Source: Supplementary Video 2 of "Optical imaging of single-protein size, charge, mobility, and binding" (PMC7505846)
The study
The authors tether single purified proteins to an indium tin oxide surface with a flexible polymer (PEG), drive them up and down with an alternating electric field, and image the evanescent light they scatter, without labels, to measure size, charge and binding.

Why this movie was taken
To follow one tethered calmodulin (CaM) molecule in real time while solutions with Ca2+ and with EGTA (which chelates Ca2+) are flowed over it alternately, in 100x diluted PBS. Drive: 4 V, 80 Hz, a regime where oscillation amplitude depends on charge. No cells are filmed. Left: image of the signal at the drive frequency (FFT image, 1 s integration), in false colour, contrast scale 1-3x10^-3; brightness reports oscillation amplitude. A single protein appears as a bright spot with a parabolic tail. Field 6.5 x 6.5 µm; solution label and clock (1 to 142 s, 142 frames) printed. "Buffer" is probably the EGTA solution, but this is not stated. Right: plot of charge change (in e, elementary charges) against time.

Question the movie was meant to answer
Does the signal, and the charge derived from it, change for a single CaM molecule as the solution is switched, and if so how?

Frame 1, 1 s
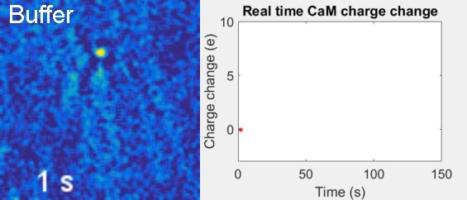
Calmodulin is a small (about 17 kDa), acidic calcium sensor with two lobes, each carrying a pair of EF-hand loops whose acidic side chains hold Ca2+. In cells, a calcium rise fills up to four sites, the lobes open to expose hydrophobic patches, and the protein grips target enzymes; when calcium falls, the ions leave and it closes. Here one purified molecule hangs on a PEG tether with no targets, and the field pulls on its net charge, so its swing reports how negative it is. Four bound ions would add up to +8 e, less if protons or other ions are displaced or screening changes, and should weaken the swing. EGTA should strip the ions off and restore it.

At 1 s the molecule sits in "Buffer", probably EGTA, so it is presumably calcium-free and near its most negative. It is swinging strongly: one compact bright spot with a faint tail stands clear of the background, as expected for a highly charged protein. The single point at 0 e is the starting reference, not a measurement of neutrality, and no binding has yet been tested. The spot alone cannot prove that this is one calmodulin; a reversible, calcium-dependent response would support its identity.

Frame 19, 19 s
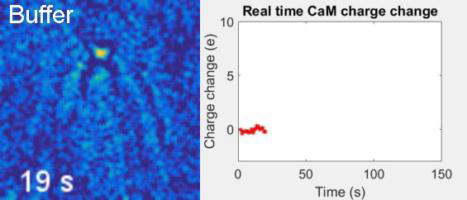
Calmodulin holds a steady average charge in buffer, with no sign of calcium binding. From 1 to 19 s its derived charge wanders only about 0.4 e either side of the start and returns close to zero. The molecule stays at the same anchoring point and keeps swinging, so the tether is holding. Its spot looks slightly weaker at 19 s, but the charge trace shows no matching positive shift, so this is probably flicker.

Acidic side chains gain and lose protons far faster than the 1 s integration, so each point averages over many such exchanges and 80 field cycles. The small wander is probably measurement noise, perhaps with slight changes in tether motion or local screening. One retained Ca2+ would add up to +2 e, several times this wander, so even partial filling of the EF hands could stand out. The flat baseline fits a calcium-free protein but cannot prove it, because a stably loaded one would also look flat.

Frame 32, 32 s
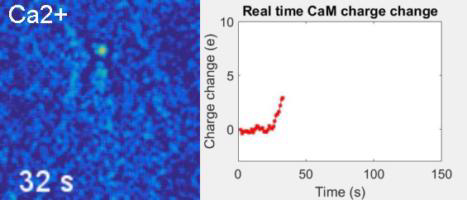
Calmodulin is losing net negative charge as calcium arrives, as expected if Ca2+ is filling its EF hands. Its derived charge stays flat until about 25 s, then climbs to about +3 e by 32 s, far beyond the earlier wander. The swing itself changes later: the spot is at full strength through 29 s, when the trace already reads +1.6 e, and dims only from 30-31 s, just as the label changes to Ca2+. The trace therefore runs a few seconds ahead of the molecule, probably through smoothing, so its slope is not a binding rate.

The gain already exceeds one ion's +2 e, so probably more than one site is occupied on average, and four calcium ions add too little mass to explain the dimming. In other work the C-terminal lobe binds more tightly (PMC11805441) and would fill first, but this signal cannot tell the lobes apart. EF hands bind in milliseconds once calcium is plentiful, so delivery by the flow probably sets the pace. Signal far from the molecule also weakens at 31-32 s, so something shared by the whole field, such as calcium screening or a change in conductivity in this very dilute buffer, probably contributes.

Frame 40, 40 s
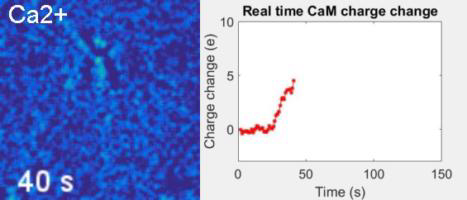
Calmodulin keeps losing net negative charge in calcium, but more slowly: the derived change goes from about +3 e to +3.7 e by 36 s, hovers there, then reaches about +4.5 e at 40 s. That nominally equals a little over two Ca2+, so the EF hands are probably part-filled on average. The slowing could mean that the tighter sites are nearly full while weaker ones load, or simply that calcium delivery is uneven. The last rise is a single point worth less than one ion, so it is not a resolved binding step.

The molecule's swing looks much weaker, but its interference pattern also changes place: the bright centre splits and slides about 0.25 µm from its buffer position by 39-40 s, leaving the original spot dark. A mark on the surface nearby does not move, so this is not stage drift. A new mean height of the molecule, a change in refractive index or a focus shift could do it. The signal summed around the anchor falls far less, so the molecule is still tethered and moving, and a charge read from brightness at one place would overstate the loss. Restoration by EGTA would rule out permanent loss.

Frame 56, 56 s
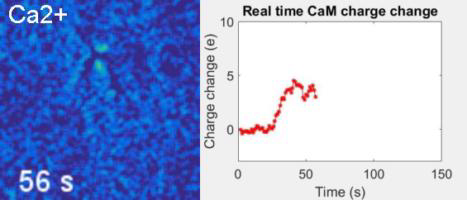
Calmodulin has stopped losing net negative charge and is fluctuating around a new calcium-altered level, probably with its EF hands part-filled on average. The derived change averages roughly +3.7 e, sagging from +4.5 e to about +2.8 e near 48 s, recovering to about +4 e by 52-54 s, then falling to +3 e at 56 s. The rise at 40 s was therefore the top of a fluctuation, not continued loading.

The fluctuation goes with the place of the molecule's bright pattern. The signal nearly fades at 48 s, then a compact spot returns close to its buffer position at 49-50 s, while the charge is near +3 e. It slides away again by about 0.25 µm at 53-54 s, when the charge is near +4 e, and is partly back at 56 s. In other work calcium leaves the N-lobe in about 10 ms and the C-lobe in about half a second (PMC11923823), too fast for swings of several seconds. A wandering mean height, refractive index or focus, perhaps from uneven delivery of solution, is likelier than ions coming and going. The level nominally matches about two Ca2+, but displaced ions, screening and this wander prevent a count.

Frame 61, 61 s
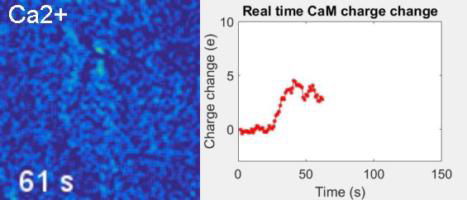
Calmodulin stays in its calcium-altered state, now at the lower end of that range, with no clear sign that it is giving the ions up. The derived change holds between about +2.6 and +3.3 e from 56 to 61 s. That repeats the low near 48 s, and it remains far above the buffer baseline.

This level nominally equals about one and a half Ca2+, which a single molecule could show only as a time average, or because screening and displaced ions alter the conversion. A small net loss of calcium is possible, since the charge shift also led the label at the first switch, but the fall has already levelled off instead of continuing as EGTA stripping should. As at 49-50 s, the low comes with a compact spot back near its buffer position, here at 57-58 s; it then slides away again and dims by 61 s. The repeat favours a wander in the molecule's mean height or in the optics over ions leaving. The tether still holds, and reversibility remains untested.

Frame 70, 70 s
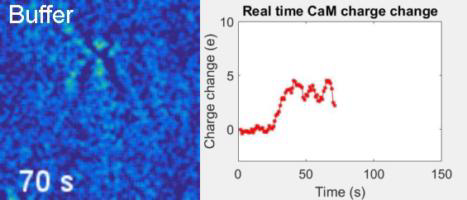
Calmodulin is probably starting to give up its calcium and regain negative charge, though the evidence is still early. In calcium its derived charge first rises from about +2.8 e to +4.5 e by 64 s and stays near there until 67 s, while its pattern again slides about 0.25 µm from the buffer position, so the low at 56-61 s was a fluctuation. Around the label change to "Buffer", between 68 and 69 s, the charge then drops to about +2.2 e by 70 s, just below every earlier low in calcium.

The drop nominally equals about one Ca2+ on average. If EGTA is arriving, it would capture freed ions and stop them rebinding; since both lobes release most of their calcium within about a second in other work (PMC11923823), solution exchange probably sets the pace. The molecule's pattern is still displaced and split at 70 s, though brighter, and signal far from the molecule brightens in the same second. Calcium's effect on the field or optics is therefore probably lifting too, and could give part of the shift. Return toward 0 e would settle reversibility.

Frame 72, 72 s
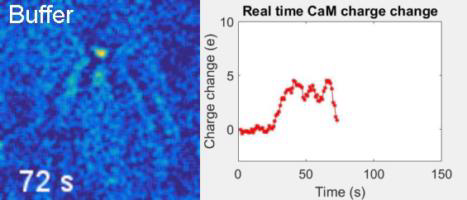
Calmodulin is regaining most of its negative charge, as expected if EGTA is stripping Ca2+ from its EF hands. Its derived charge falls from about +2.2 e at 70 s to +1.2 e at 71 s and +0.9 e at 72 s, below every fluctuation in calcium and close to the buffer baseline. The remainder is nominally less than half a Ca2+, so the sites are probably empty most of the time.

The molecule also swings more strongly: signal brightens at the anchor by 71 s, and at 72 s its pattern is back at the position it held in the first buffer, as one compact bright spot. That recovery argues against detachment or permanent sticking. It also shows that the displacement seen in calcium was reversible and tied to the solution, so part of it may come from the solution's optics or conductivity and not from bound ions.

The fall from +4.5 e has taken only about five seconds, somewhat faster than the full rise, but still slow beside known release rates, so solution exchange probably sets the pace. The baseline is not yet reached.

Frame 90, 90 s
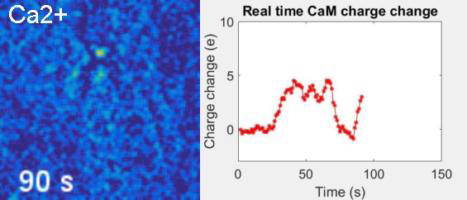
Calmodulin has completed one reversible cycle and is now losing negative charge again, probably as Ca2+ refills its EF hands. The derived charge reaches the original baseline by about 75 s and the spot stays compact and bright through 84 s, so the same tethered molecule has recovered its swing. This settles reversibility and rules out detachment or permanent sticking, though reversible screening by calcium could still contribute.

The charge then drifts to about -0.8 e by 84 s, below the earlier wander. EGTA may have removed residual calcium, but the shift is under half an ion's charge, so slow drift in screening or tether motion is equally plausible.

From about 85 s the charge climbs to +3 e at 90 s, slightly faster than the first rise, and the spot dims. At 87 s the trace already reads +1.7 e while the label says "Buffer" and the spot is still bright, so temporal smoothing probably advances the trace; its slope should not be read as a binding rate.

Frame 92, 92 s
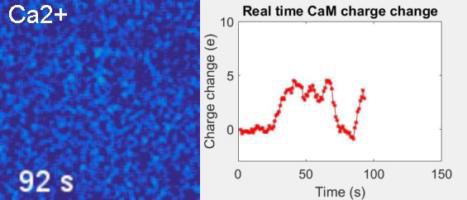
Calmodulin has probably returned to a calcium-altered state, with its EF hands again partly filled on average, and then disappears from view in the latest second. The derived charge peaks near +3.6 e at 91 s and slips to +2.9 e at 92 s, inside the range of the first calcium exposure. One brief peak is too short to compare levels.

The swing weakens at 90 s, in a single step: the spot is at full strength through 89 s, when the trace already reads about +2.6 e, and clearly dimmer at 90-91 s. It remains compact, with a tail, and begins to slide the same way as in the first exposure. As at the first switch, the molecule changes after the trace does.

At 92 s the spot and tail almost vanish. The charge makes no matching jump, and signal far from the molecule dims too, which ion binding by one calmodulin could not cause. A shared interruption of the drive, flow or optics is likelier. Brief surface sticking or detachment cannot be excluded from one frame; the spot's return would argue against loss.

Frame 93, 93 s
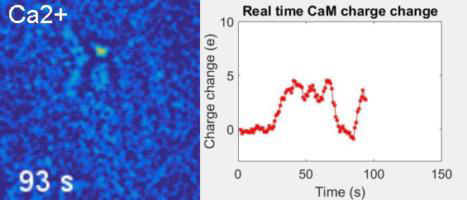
Calmodulin is swinging again after a one-second lapse, while its derived charge hardly changes, at about +2.8 e. The molecule was therefore not lost at 92 s: a compact spot returns at the same anchor, about as bright as at 90-91 s, so detachment and lasting sticking are unlikely and the 92 s loss was a brief dropout.

With the solution still labelled Ca2+, a sudden emptying and refilling of the EF hands is a poor explanation. In other work calcium leaves the N-lobe in about 10 ms and the C-lobe in about half a second (PMC11923823), so the four sites should not swap state together for one second, and the charge trace shows no matching jump. Faint signal beside and below the spot returns too, which points to a shared cause such as a passing disturbance of flow, field or optics, though momentary sticking remains possible. Calmodulin is probably still partly calcium-loaded, near the lower end of its first-exposure range.

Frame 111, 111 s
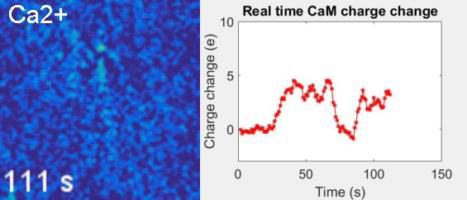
Calmodulin stays in its calcium-altered state, with its EF hands probably part-filled on average, but it settles lower than in the first exposure. The derived charge dips to about +1.9 e near 96 s, hovers around +2.5 e, touches +2 e near 106 s, then recovers to about +3.3 e by 111 s. It never returns to baseline, and these wanders of less than one ion's charge do not resolve individual Ca2+ binding or release.

The average is roughly +2.6 e, against +3.7 e in the first exposure. However, this climb began near -0.8 e, so the total shift is almost the same; baseline drift could explain the difference, as could less calcium delivered.

The molecule swings weakly, as a dimmed spot and a separate tail. Its pattern again slides from the buffer position, but steadily and only by about 0.13 µm, half the extreme reached in the first exposure. The slide repeats in calcium, though here it does not follow the small charge wanders. The spot brightens at 108 s just as the charge turns more positive, opposite to expectation, so single-second brightness is a poor guide to calcium occupancy.

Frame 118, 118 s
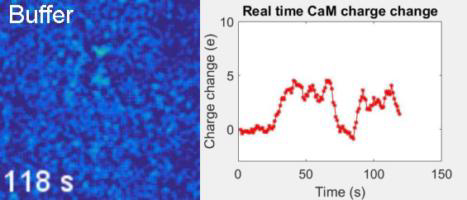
Calmodulin has probably begun giving up its calcium again, as expected if EGTA is arriving for a second time. Its derived charge first peaks near +4.1 e at 112 s, so the lower level noted at 111 s was not a ceiling for this exposure. It then falls without pause to about +1.4 e at 118 s, below every low since the second calcium level was reached. The label changes to "Buffer" between 114 and 115 s, just after the fall starts, so the trace again runs slightly ahead.

The loss nominally equals a little over one Ca2+ on average. It is slower than the first release, and both are far slower than known calcium release from either lobe, so slower solution exchange is the likeliest reason.

The swing is erratic and has not recovered. A compact bright spot appears at its buffer position at 114 s, before the label changes; the molecule vanishes at 115 s, the first second in buffer, along with signal far away. It returns displaced at 116 s, nearly fades at 117 s and is weak and split at 118 s. The dropout again probably has a shared cause, perhaps the switch itself, not detachment. A return to baseline is still needed.

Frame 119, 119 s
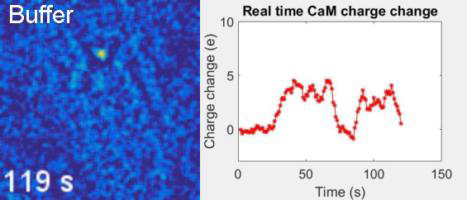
Calmodulin is regaining most of its negative charge for a second time, as expected if EGTA is stripping Ca2+ from its EF hands again. Its derived charge drops from about +1.4 e to +0.6 e in one second, the largest step of this fall so far, which leaves it just above the wander of the original buffer baseline. The remainder is nominally about a third of one Ca2+, so the sites are probably empty most of the time.

The molecule's swing strengthens at the same moment: the weak, split pattern becomes a compact bright spot at the same anchor. Bright single seconds have misled before, as at 108 s, but here the charge moves the expected way, as it did at 72 s in the first release. That argues against detachment or lasting sticking after the 115 s dropout. Loss of calcium screening could still give part of the recovery, and a sustained baseline is needed to complete the second cycle.

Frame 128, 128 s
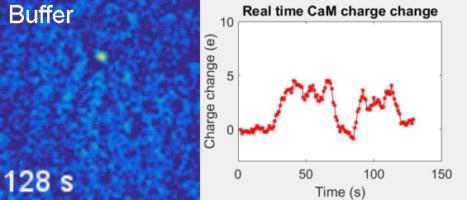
Calmodulin has reached a second low-calcium state, probably with its EF hands empty most of the time, so the release seen by 119 s was not a passing fluctuation. The derived charge stops falling and stays between about +0.4 and +0.9 e through 128 s, and the molecule keeps swinging as a compact spot.

The return is only partial. After the first exposure the charge fell fully to zero and the swing regained its starting strength; here the spot stays dimmer than in either earlier buffer, and the signal summed around it is no higher than in calcium. Its pattern also slides about 0.1 µm past its starting position, away from the direction taken in calcium.

The remaining charge is less than half of one Ca2+'s, so a trace of calcium may still visit the sites if washing is incomplete. However, retained calcium should hold the pattern on calcium's side, not push it past the start. Slow drift in focus, mean height or the field therefore explains the offset better. The slight rise to +0.9 e at 128 s is within recent wander and does not yet indicate calcium rebinding.

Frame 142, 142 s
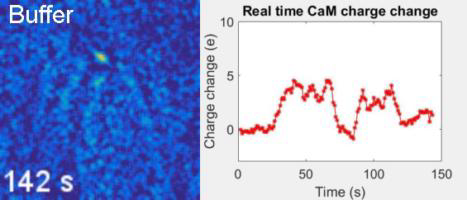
Calmodulin ends the movie in its low-calcium state, but its apparent charge drifts upward without a new calcium supply. The derived change climbs from about +0.9 e at 128 s to +1.6 e by about 134 s and stays near there, apart from a one-point dip to about +0.7 e, ending near +1.3 e. The slight rise at 128 s was therefore the start of this drift.

The solution is still labelled "Buffer" and the molecule keeps swinging as a compact spot, no dimmer at its centre than at 119-128 s, so refilling of the EF hands is unlikely. Its pattern has instead slid further past its starting position, by about 0.13 µm, in the direction opposite to calcium. A charge read at a fixed place would then rise as the spot moves off it, so drift in focus, optics or the molecule's mean height is the likelier cause, though residual calcium cannot be excluded.

Across the movie, one tethered molecule loses apparent negative charge in calcium and regains it in buffer, fully once and partly once. That supports reversible Ca2+ binding, but drift approaching one ion's charge, plus changes shared by the whole field, prevents counting individual ions.

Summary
Calmodulin is an acidic protein whose four EF hands bind Ca2+. In cells, binding exposes hydrophobic patches that grip target enzymes. Here one tethered molecule, with no targets, swings in the field according to its net charge. Bound ions should make it less negative and weaken the swing; EGTA should reverse this.

In buffer the molecule swings strongly and its charge stays near 0 e of change (1-25 s). As calcium arrives it loses negative charge, reaching about +4.5 e by 40 s, then fluctuates between about +2.6 and +4.5 e. Its spot dims, and its pattern splits and slides by up to about 0.25 µm. Back in buffer, charge, swing and position all recover by about 75 s; the charge drifts to -0.8 e by 84 s. A second exposure takes it to about +3.6 e at 91 s; it then wanders between +1.9 and +4.1 e, with a smaller slide. The second wash brings it to about +0.5 e near 120 s, with a weaker swing than before, followed by upward drift, ending near +1.3 e. The trace runs a few seconds ahead of the images, and solution exchange probably sets the pace, since known Ca2+ exchange is much faster.

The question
Yes: the charge derived for this molecule shifts positive in calcium and back in buffer, twice, by roughly 3.5-4 e on average at the first three switches and about 2 e at the last. The movie answers this clearly for direction. The 1, 56, 90, 111 and 142 s frames show it, with the first return complete and the second partial. The image signal changes too: the spot is dimmer and displaced at 56 and 111 s and compact at 1, 72 and 142 s. Single seconds mislead, as at 92 and 115 s, when the molecule drops out for a second, and at 108 s.

The movie only partly answers why. Ca2+ binding is the likeliest cause, but signal far from the molecule also weakens in both calcium exposures and returns in the first wash. In a related charge-driven sensor the field depends on the solution's resistance (PMC9221260), so a changed field, screening or optics may supply part of the shift. It is one molecule, without a non-binding control, so ions cannot be counted.

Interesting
1. Calmodulin's shift stays well below the +8 e expected from four Ca2+. Its sites may be part-filled, or displaced ions and screening may hide charge. The shortfall is clear, its cause uncertain. Titrating calcium on wild-type and EF-hand mutants, with a non-binding acidic protein as control, would separate these.

2. In the first calcium exposure the charge wanders by 1-2 e over roughly ten seconds, too slowly for ordinary ion exchange, and the wander follows the sliding of the molecule's pattern. The final drift in buffer also goes with a slide, in the opposite direction. A charge read at a fixed place would respond to either. The link is not clear in the second exposure, so confidence is moderate. Measuring the signal in a window that follows the pattern, on steady calcium, would test it.

3. The slide is reversible and tied to the solution, while a mark on the surface stays put. Calmodulin might ride at a new mean height, because its charge has changed or because its exposed hydrophobic patches touch the surface; a new refractive index or focus is at least as plausible. Tethered particles of fixed charge in the same solutions would show whether calcium is needed at the protein. A target peptide covering the patches would test contact, allowing for its own charge.

